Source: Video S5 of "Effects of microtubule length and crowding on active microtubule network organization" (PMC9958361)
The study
The authors use computer simulations, and experiments with purified proteins, to ask what controls how microtubules and the motors that cross-link them organize. KIF11 (human kinesin-5) can bind two microtubules at once and walks towards their plus ends.

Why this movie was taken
It is the experimental part, in which tubulin concentration is varied. There are no cells: pig brain tubulin polymerizes in a sealed, passivated glass chamber about 20 µm high, at 33 °C, with 20 nM KIF11-mGFP, ATP, GTP and docetaxel and no crowding agent. Four separate experiments are shown side by side, left to right: 10, 25, 40 and 55 µM tubulin. Gray is CF640R-labeled tubulin (3.5% labeled); the motor is not shown. Spinning disk confocal images at the chamber midplane. Brightness is probably adjusted separately for each panel (stated for the matching figure), so do not compare it between panels. The clock (h:min:s) runs from 0 to 1 h, about 1 min per frame; imaging began around 3 min after warming. Scale bars 100 µm.

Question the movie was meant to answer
How does the organization of the microtubules change over time, and does it differ with tubulin concentration?

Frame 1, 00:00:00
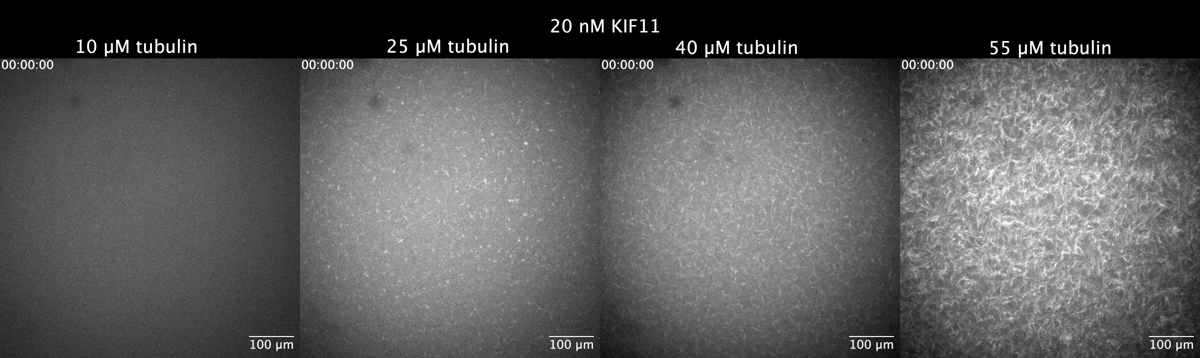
Tubulin dimers bind GTP and polymerize into polar microtubules, and docetaxel promotes their nucleation and then stabilizes them, so polymer should accumulate rather than turn over. KIF11 is a tetramer with a motor pair at each end. From other work, it slides antiparallel microtubules apart, holds parallel ones together, and can gather plus ends into asters if motors reach those ends and stay there. Tubulin concentration affects how fast microtubules nucleate and grow, and so their number, length and crowding. With KIF11 fixed at 20 nM, more tubulin also means fewer motors per polymer. The experiment asks whether these changes shift the network between separate clusters and extended bundles.

About 3 minutes after warming, the four mixtures already differ. At 10 µM, tubulin gives an even haze, so it is still dimers or microtubules too short or sparse to resolve. At 25 µM, microtubules have gathered into scattered compact foci, possibly early motor-made clusters, though local nucleation could also produce them. At 40 µM they form a fine mesh of short, curved threads with a few brighter spots. At 55 µM they have already assembled into dense, wavy, interwoven strands, probably bundles rather than single filaments. One frame cannot show whether motors are moving any of this.

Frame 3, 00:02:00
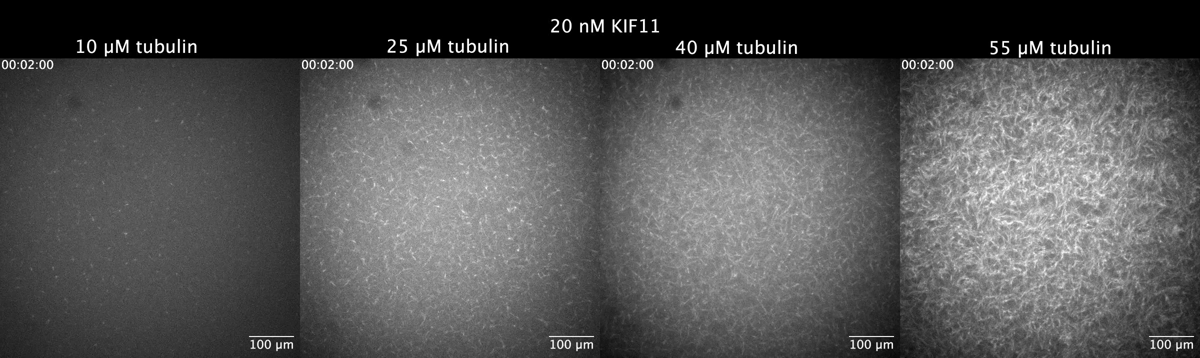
At 10 µM, tubulin has now crossed from an even haze into visible assemblies: a few faint specks are present by 1 minute, and many more, some brighter, by 2 minutes. This delay fits slow nucleation, since several dimers must meet to start a microtubule and low tubulin makes that rare. Each speck is several micrometres across and probably holds a few short microtubules, perhaps already cross-linked by KIF11. They appear scattered throughout the field, with no sign of material being drawn in from a distance, so local growth and capture of neighbours seem likelier than large-scale contraction.

At 25 µM, short threads become more numerous among the foci, so this mixture looks less purely clustered than the first frame suggested. The 40 µM mesh fills in slightly, consistent with continued polymerization. At 55 µM the dense strands largely keep their arrangement, so most of their assembly probably preceded imaging. Motor-driven movement is still not evident in any mixture.

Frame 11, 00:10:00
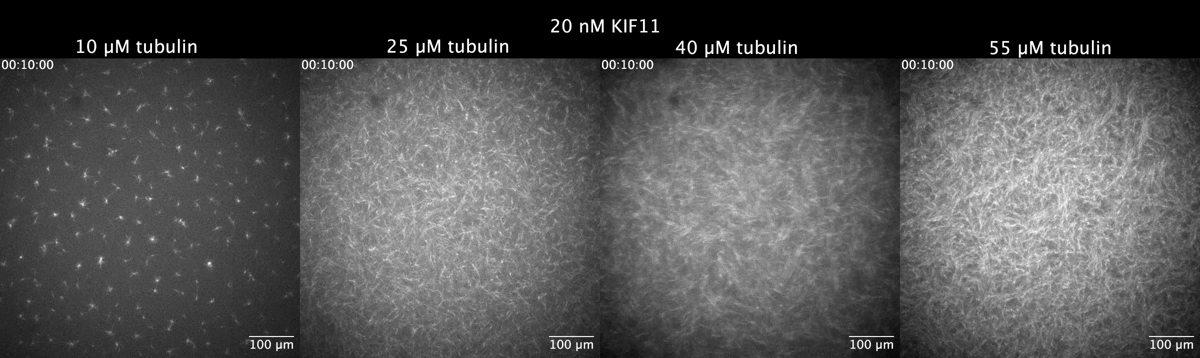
At 10 µM, microtubules are building separate, star-like clusters. Over 8 minutes the faint specks become compact bright centres, many with short arms, about 15-20 µm across and tens of micrometres apart. These look like small asters, which would fit KIF11 walking to plus ends and holding them together, though with the motor and polarity unseen, radial growth from a shared nucleation site could look similar. Clear gaps between them probably limit further capture.

At 25 µM, the early foci become less distinct as short threads fill the field, so they did not go on to form separate asters. At 40 µM, the fine mesh gradually coarsens into longer, wavy, locally aligned bundles, suggesting that growth, crowding and cross-linking now favour side-by-side contact.

At 55 µM, strands fill the gaps and some regions slowly align into broader streaks while many landmarks stay put. So this network is still remodelling locally; motor sliding is plausible, but continued growth could contribute.

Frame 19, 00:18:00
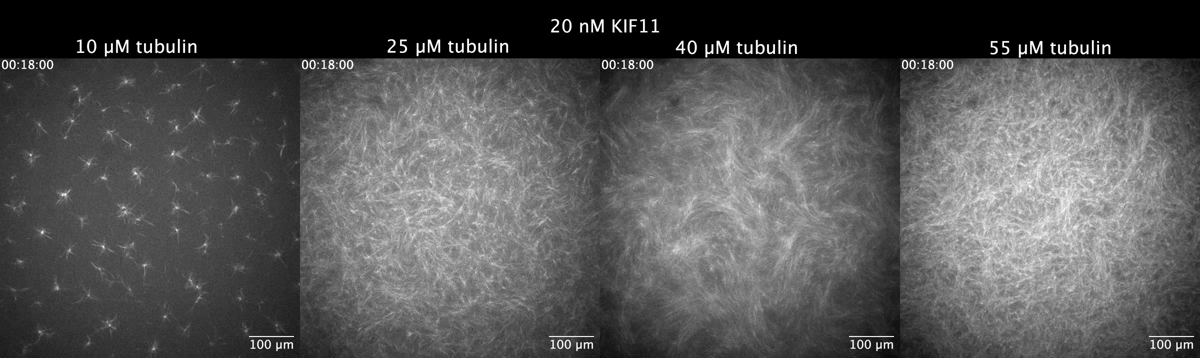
At 10 µM, the asters are growing and fusing. Clusters become about a third fewer, and the typical one widens from about 16 to 28 µm, with longer arms around bright centres. One pair roughly 30 µm apart closes and becomes a single aster between 10 and 13 minutes, and others follow. Arms lengthen as tubulin adds on, and where they touch, KIF11 could cross-link them and pull neighbours together. So the gaps limited capture less than I suggested, although some asters may also have drifted out of the midplane.

At 40 µM, microtubules reorganize most, forming long, curved, swirling bundles with sparser regions between them. Much of this appears by 13 minutes and then evolves more gradually. Bending and realignment over tens of micrometres suggest sliding within a connected network, though growth under confinement could also buckle bundles. The 25 µM threads lengthen and begin to align locally, following a similar course later.

At 55 µM, the main streaks and junctions stay put while the finer strands lose contrast, and local alignment hardly rises. Dense cross-linking in many directions probably prevents large-scale rearrangement. A fixed pattern does not mean fixed microtubules: filaments sliding along their own axes through the mesh would leave it looking much the same.

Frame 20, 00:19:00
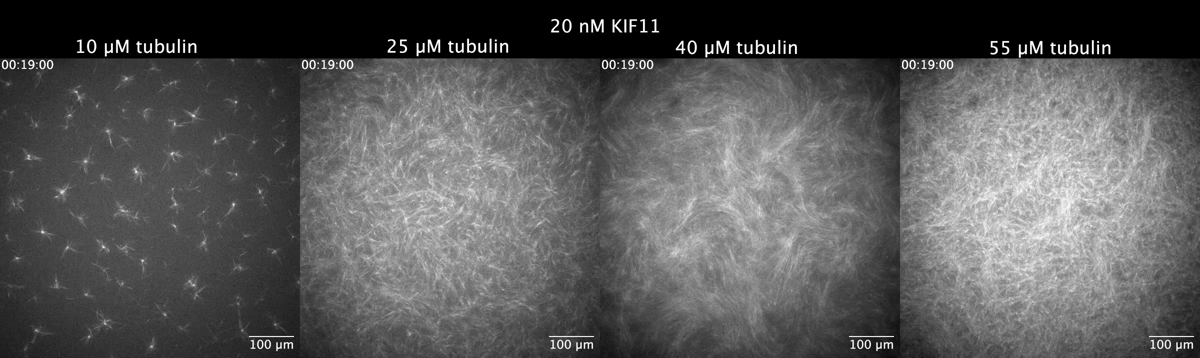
The coarse organization of all four networks holds over this minute, so the large rearrangements take many minutes rather than one. At 10 µM, most asters keep their neighbours while their arms shift, and no fusion completes. One pair joined by a thin arm does close, from about 52 to 46 µm, so capture is occasional but already draws linked neighbours together at several micrometres per minute. The 25 µM threads and the 40 µM swirls keep their overall pattern, although their finer strands shift noticeably.

The 55 µM network changes least. Its broad streaks and sparse pockets stay in place, and most of the fine strands between them can still be matched from one frame to the next, with only slight bending. The strands are dimmer against the haze than before but still distinct, so they have not merged into one mass. The many contacts in this dense mesh probably hold the bundles where they are. Sliding of single filaments along these bundles would not show here, because every microtubule carries the same label.

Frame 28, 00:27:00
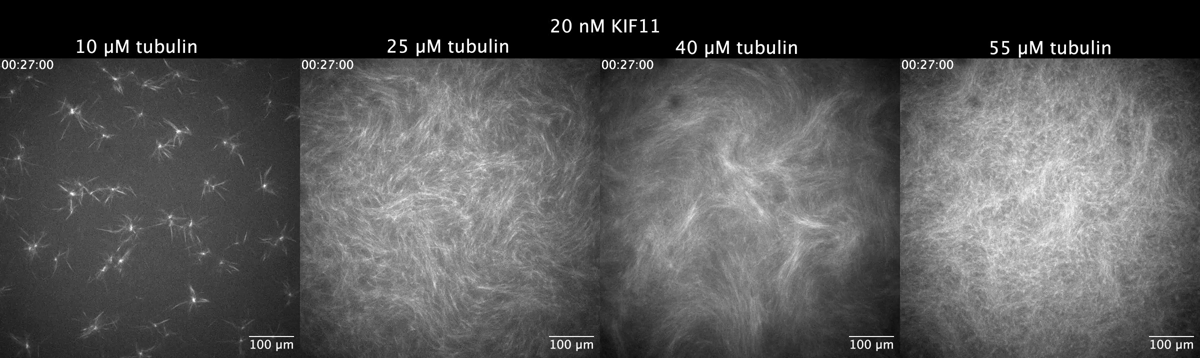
At 40 µM, the connected network is now gathering microtubules into fewer, denser bundles. Over 8 minutes a nearly straight central bundle progressively bows, then sharpens into a kink, while the arch below it loses definition, a new dense bundle condenses beside it and sparse pockets deepen. This steady one-way change is hard to explain by thermal bending and favours KIF11 sliding cross-linked microtubules. In similar docetaxel mixtures at high tubulin, KIF11 slides antiparallel microtubules so that bundles buckle and merge (PMC9388136). Growth-driven buckling remains possible, but would not by itself empty the pockets.

At 25 µM, short threads become longer, arched and aligned bundles, so this mixture continues on the 40 µM course with a delay.

At 10 µM, asters keep drawing together as their arms lengthen, and some fuse. The bridged pair closes from about 46 to 22 µm by 23 minutes and then becomes one aster; another pair closes from about 90 to 53 µm, and a short chain from about 135 to 95 µm in 2 minutes. The whole field of asters also shifts about 40 µm in the last minute, so only distances between asters say anything about pulling.

At 55 µM, the broad streaks persist while the finer strands become less distinct, so no comparable condensation appears.

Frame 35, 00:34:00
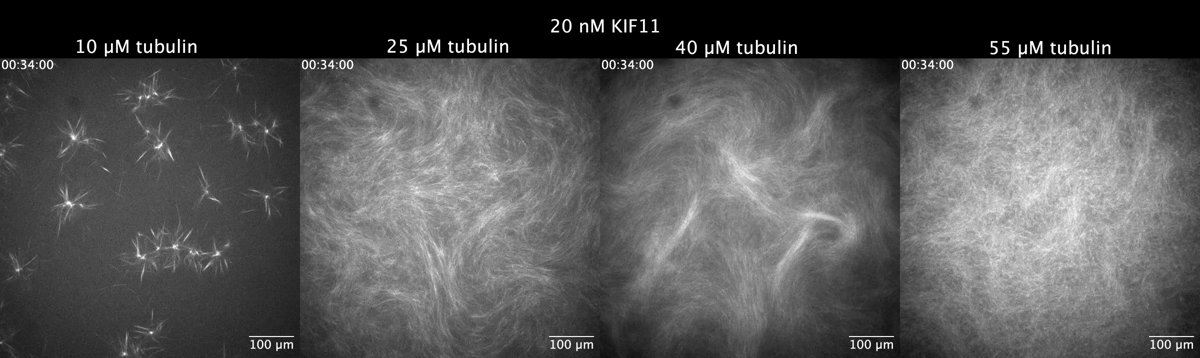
At 10 µM, asters keep pulling together and fusing, now in larger groups. One touching pair becomes a single bright-centred aster, another pair closes its gap and almost merges, and the lower asters line up into a chain that shortens from roughly 240 to 170 µm in the last 2 minutes. This inward pull fits plus ends gathered at the centres: KIF11 bridging antiparallel arms and walking toward both plus ends would draw two such asters together, whereas plus-end-out asters should be pushed apart. In other docetaxel mixtures with 10 µM tubulin, KIF11 is indeed concentrated at the aster poles (PMC9388136). That weakens the shared-nucleation alternative. Contraction probably adds up across the chain's links, while a loose bundle outside it remains uncaptured.

At 25 µM, threads align into longer streams that converge like a funnel. At 40 µM, the side bundle curls into a tight hook and the main bundles sharpen, so condensation continues. At 55 µM, the framework barely changes and alignment does not grow, consistent with a mesh too interconnected to align or contract, though the movie cannot tell whether single filaments slide within it.

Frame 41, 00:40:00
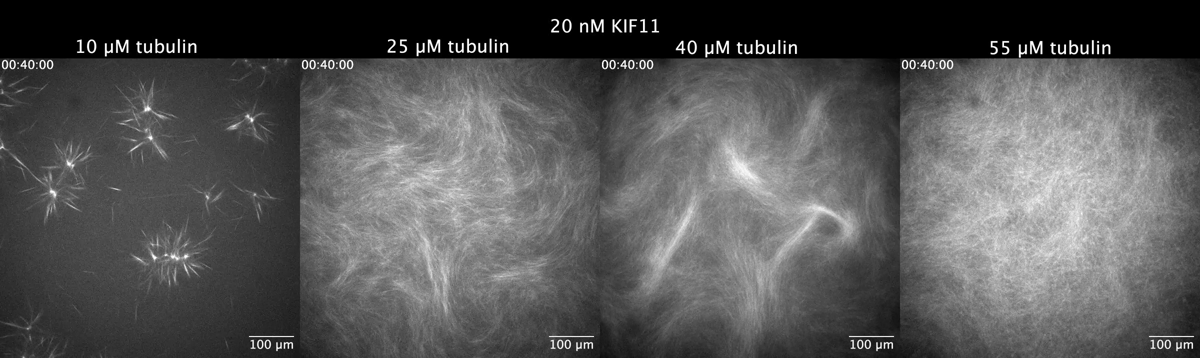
At 10 µM, asters keep contracting toward one another, and the steadiness points to motor pulling rather than drift. The chain's outer centres close from about 170 to 70 µm at a nearly constant rate, some 4 µm/min per link. KIF11 slides a single antiparallel overlap at about 27 nm/s, or 1.6 µm/min (PMC10987665), so each link probably adds up more than one overlap. The centres stay distinct in a tight row with arms fanning outward. Elsewhere one pair fuses into a single aster, and two left-hand asters halve their separation at about 12 µm/min. That is faster still, so several overlaps in series, or some drift, may contribute. A loose bundle still sits uncaptured in a gap, consistent with pulling needing contact.

At 25 µM, the funnel narrows into a denser bundle and emptier patches appear, so condensation has begun here too. At 40 µM, the central bundle becomes thicker and denser, while the hook opens into a sharper bend, possibly under tension. The 55 µM framework again holds.

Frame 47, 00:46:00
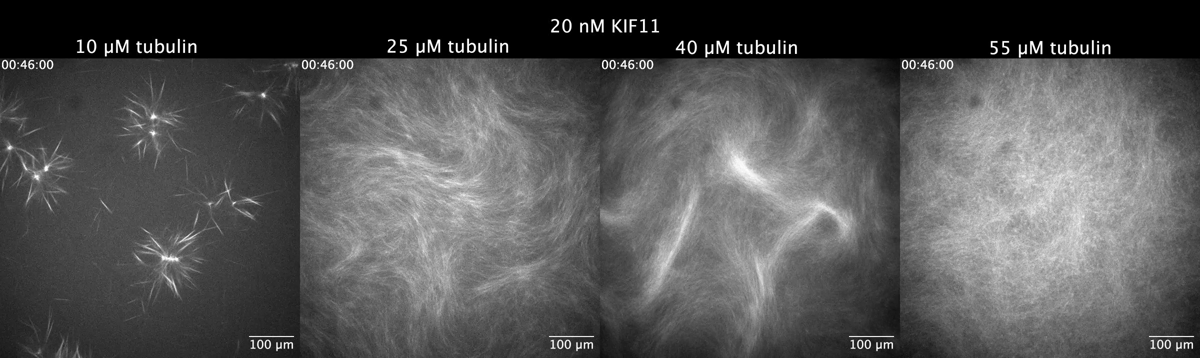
At 10 µM, KIF11 probably keeps pulling linked asters together, but the contraction now slows as their centres get close. The row's outer centres close from about 70 to 30 µm, and the left pair from about 75 to 30 µm, falling from roughly 10 to 5 µm/min. The upper pair slows too. Packed plus ends may be running out of antiparallel overlap or resisting compaction, so contact need not mean quick fusion. Another aster, joined to the left pair by a long bundle, approaches as the pair moves toward it, as expected if tension acts along that bridge. Two small right-hand asters also converge, and their arms now nearly bridge to the row. A lone bundle rotates and wanders, still uncaptured.

At 25 µM, streams merge into a broad arch while the funnel's dense bundle spreads out, so the condensation I reported there did not last. At 40 µM, condensation continues: the fan of threads below the centre narrows and gathers into a new dense bundle at the foot of the side bundle.

The 55 µM framework shows no clear change, yet it is not inert. In a companion experiment of this study at the same tubulin and KIF11 concentrations, sparsely labelled microtubules slide along their own axes at about 30 nm/s, without changing the mesh as a whole.

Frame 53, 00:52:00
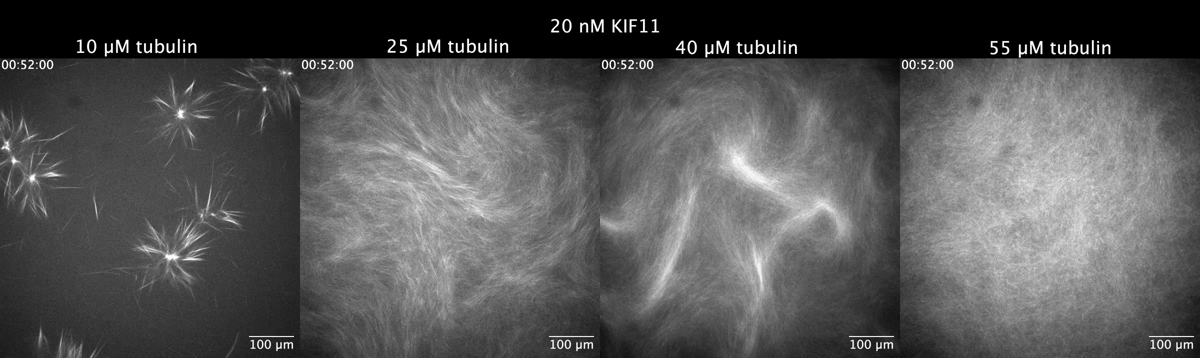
At 10 µM, KIF11 probably carries asters through to full fusion, so the slowing I noted did not mean they were stalling. The left pair's centres merge within about 3 minutes, and the upper pair closes steadily at roughly 5 µm/min into one bright core. The row is slower, its centres still partly distinct as it compacts, perhaps because several packed cores resist together.

The long bridge at the left now shortens as its aster approaches the fused one (about 90 to 55 µm), while another aster enters the field and closes on the bridged one. Shortening in successive links, with arms still radiating outward, favours pulling through connected arms. The upper aster also moves tens of micrometres sideways; without a clear continuous bridge, drift remains possible. The lone bundle only rotates.

At 25 µM, streams sharpen into longer diagonal bundles. At 40 µM, the lower bundle narrows and brightens, and the central bundle lengthens from about 160 to 195 µm toward the side bundle's bend. Lengthening fits antiparallel sliding, which extends a bundle, though more microtubules may also be joining its end. The rest of the 40 µM framework holds, so condensation is now slow. The 55 µM framework remains in place.

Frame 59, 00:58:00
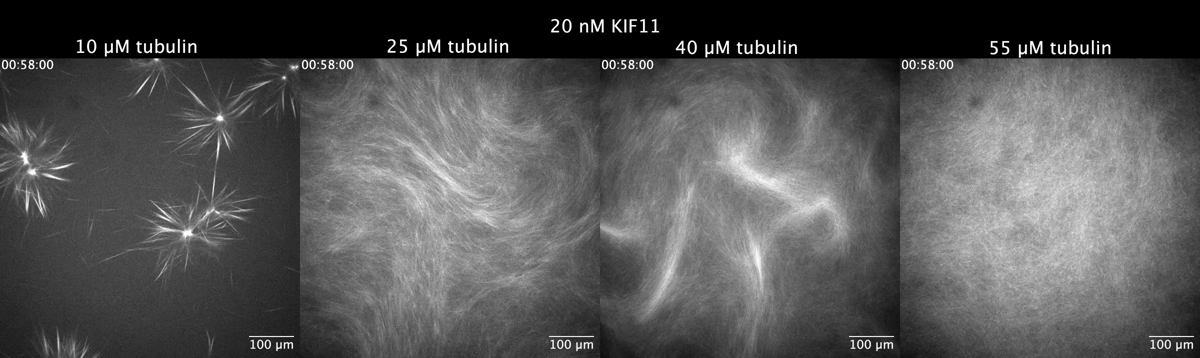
At 10 µM, two asters capture each other through a new bridge, the clearest evidence yet that pulling needs contact. The upper aster drifts sideways while staying about 225-240 µm from the small right-hand aster. By 56 minutes a thin, straight bundle joins them; it brightens, and the distance falls to about 210 µm in 2 minutes as both ends move inward. KIF11 probably cross-links overlapping antiparallel arms and puts the bridge under tension, zipping in more microtubules. The speed, about 7-11 µm/min, is fast for one sliding overlap, so drift may contribute.

The small aster's two centres merge, the row's core becomes one bright mass, and the gap between them steadily closes from about 120 to 75 µm. At the left, three centres become two. The uncaptured lone bundle rotates and fades, probably leaving focus.

At 25 µM, streams coarsen into sharper, curving bundles. At 40 µM, the central bundle lengthens a little further, reaching about 210 µm, while the other main bundles and the 55 µM framework largely hold, so organization remains divided between contracting asters and connected networks.

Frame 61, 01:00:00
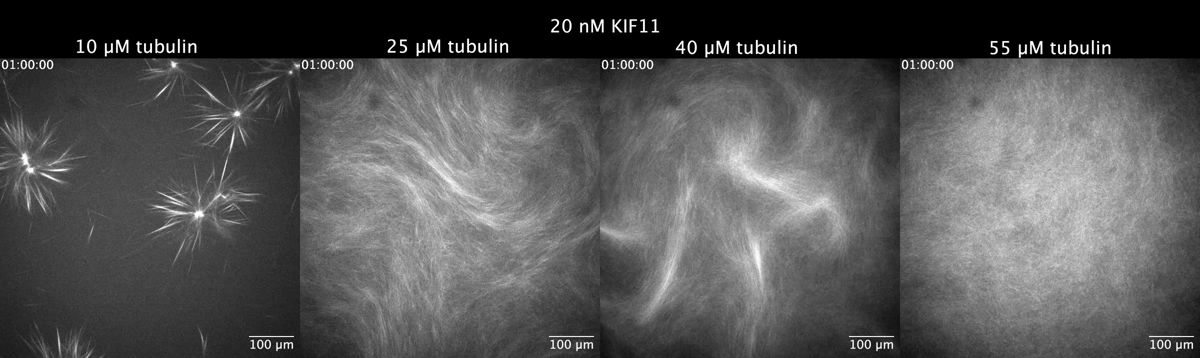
At 10 µM, the new bridge keeps hauling its asters together, most likely because KIF11 is still sliding antiparallel arms within it. The bridge stays straight while the distance falls steadily from about 210 to 185 µm. The lower cluster does most of the approaching, moving upward as a unit, while its own two centres close more slowly (about 75 to 65 µm). The upper aster moves mainly sideways and closes on its right-hand neighbour, where their arms interleave, so it is probably pulled from several sides. Some shared drift may contribute, since the asters around it also shift. The left pair tightens slightly without fusing.

At 25 µM, the central diagonal bundle sharpens slightly; the 40 µM bundles and 55 µM framework hold. So at one hour, low tubulin gives separate contracting asters, intermediate levels give aligned bundles, and the highest gives a dense mesh whose pattern hardly moves, even though single microtubules may still be sliding inside it. These conditions change polymer amount, length, crowding and motors per polymer together, so the movie cannot say which one decides the outcome.

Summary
Tubulin polymerizes into docetaxel-stabilized microtubules, and KIF11 probably cross-links and slides them, so growth sets how far each assembly reaches. At 10 µM, polymer appears as specks by 2 minutes and small asters by 10. Neighbouring asters already fuse from about 11 minutes, and from about 30 minutes whole chains contract. The asters become fewer and larger, from about 30 µm across at 18 minutes to about 200 µm for the largest at 60. Motors most likely slide antiparallel arms while plus ends gather at the centres; polarity was not seen here, but KIF11 concentrates at such poles in similar mixtures (PMC9388136). At 25 µM, early foci give way to threads by 10-18 minutes, then to long, streaming bundles. At 40 µM, a fine mesh becomes swirls by 18 minutes and dense bundles by 27-34, which go on condensing until about 50 minutes. At 55 µM, wavy strands are dense from the start. Broad streaks hold, and the texture becomes finer and more even by 60 minutes without aligning or condensing.

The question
The movie answers clearly that organization changes over time and differs with tubulin. The 18-minute frame already separates isolated asters (10 µM) from connected networks. Local alignment of the threads roughly doubles over the hour at 25 and 40 µM, earlier at 40, but barely changes at 55 µM, which stays a dense mesh. It answers only partly why. Polymer amount, length, crowding and motors per microtubule change together, and the motor is unseen. One field per condition cannot show reproducibility, and 25 µM and 10 µM are still changing at one hour.

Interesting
1. Asters seem to pull through contact. A straight bridge appears by 56 minutes, then its ends approach at about 10 µm/min, several times the 1.6 µm/min of a single KIF11 overlap (PMC10987665). Capture range may be set by arm length, and overlaps may act in series. Moderately sure, as drift may contribute. Test: cut the bridge with a laser and look for recoil, or inhibit KIF11 mid-movie.

2. Early foci at 25 µM do not become asters. Faster growth may keep motors from gathering plus ends, as proposed for similar mixtures (PMC9388136), or new microtubules may simply link the foci. The loss of distinct foci is clear; the cause is a guess. Test: image KIF11-mGFP and mark polarity, with and without motor.

3. The 55 µM mesh looks still but is active. In the study's companion movie at these concentrations, tracer microtubules slide lengthwise at about 30 nm/s. So motors are probably working there without reorganizing the mesh, perhaps because links in many directions hold it together, while 40 µM condenses most. Sure of the tracer motion, less sure of the reason. Test: use tracers at all four concentrations, and keep the motor-to-tubulin ratio constant.

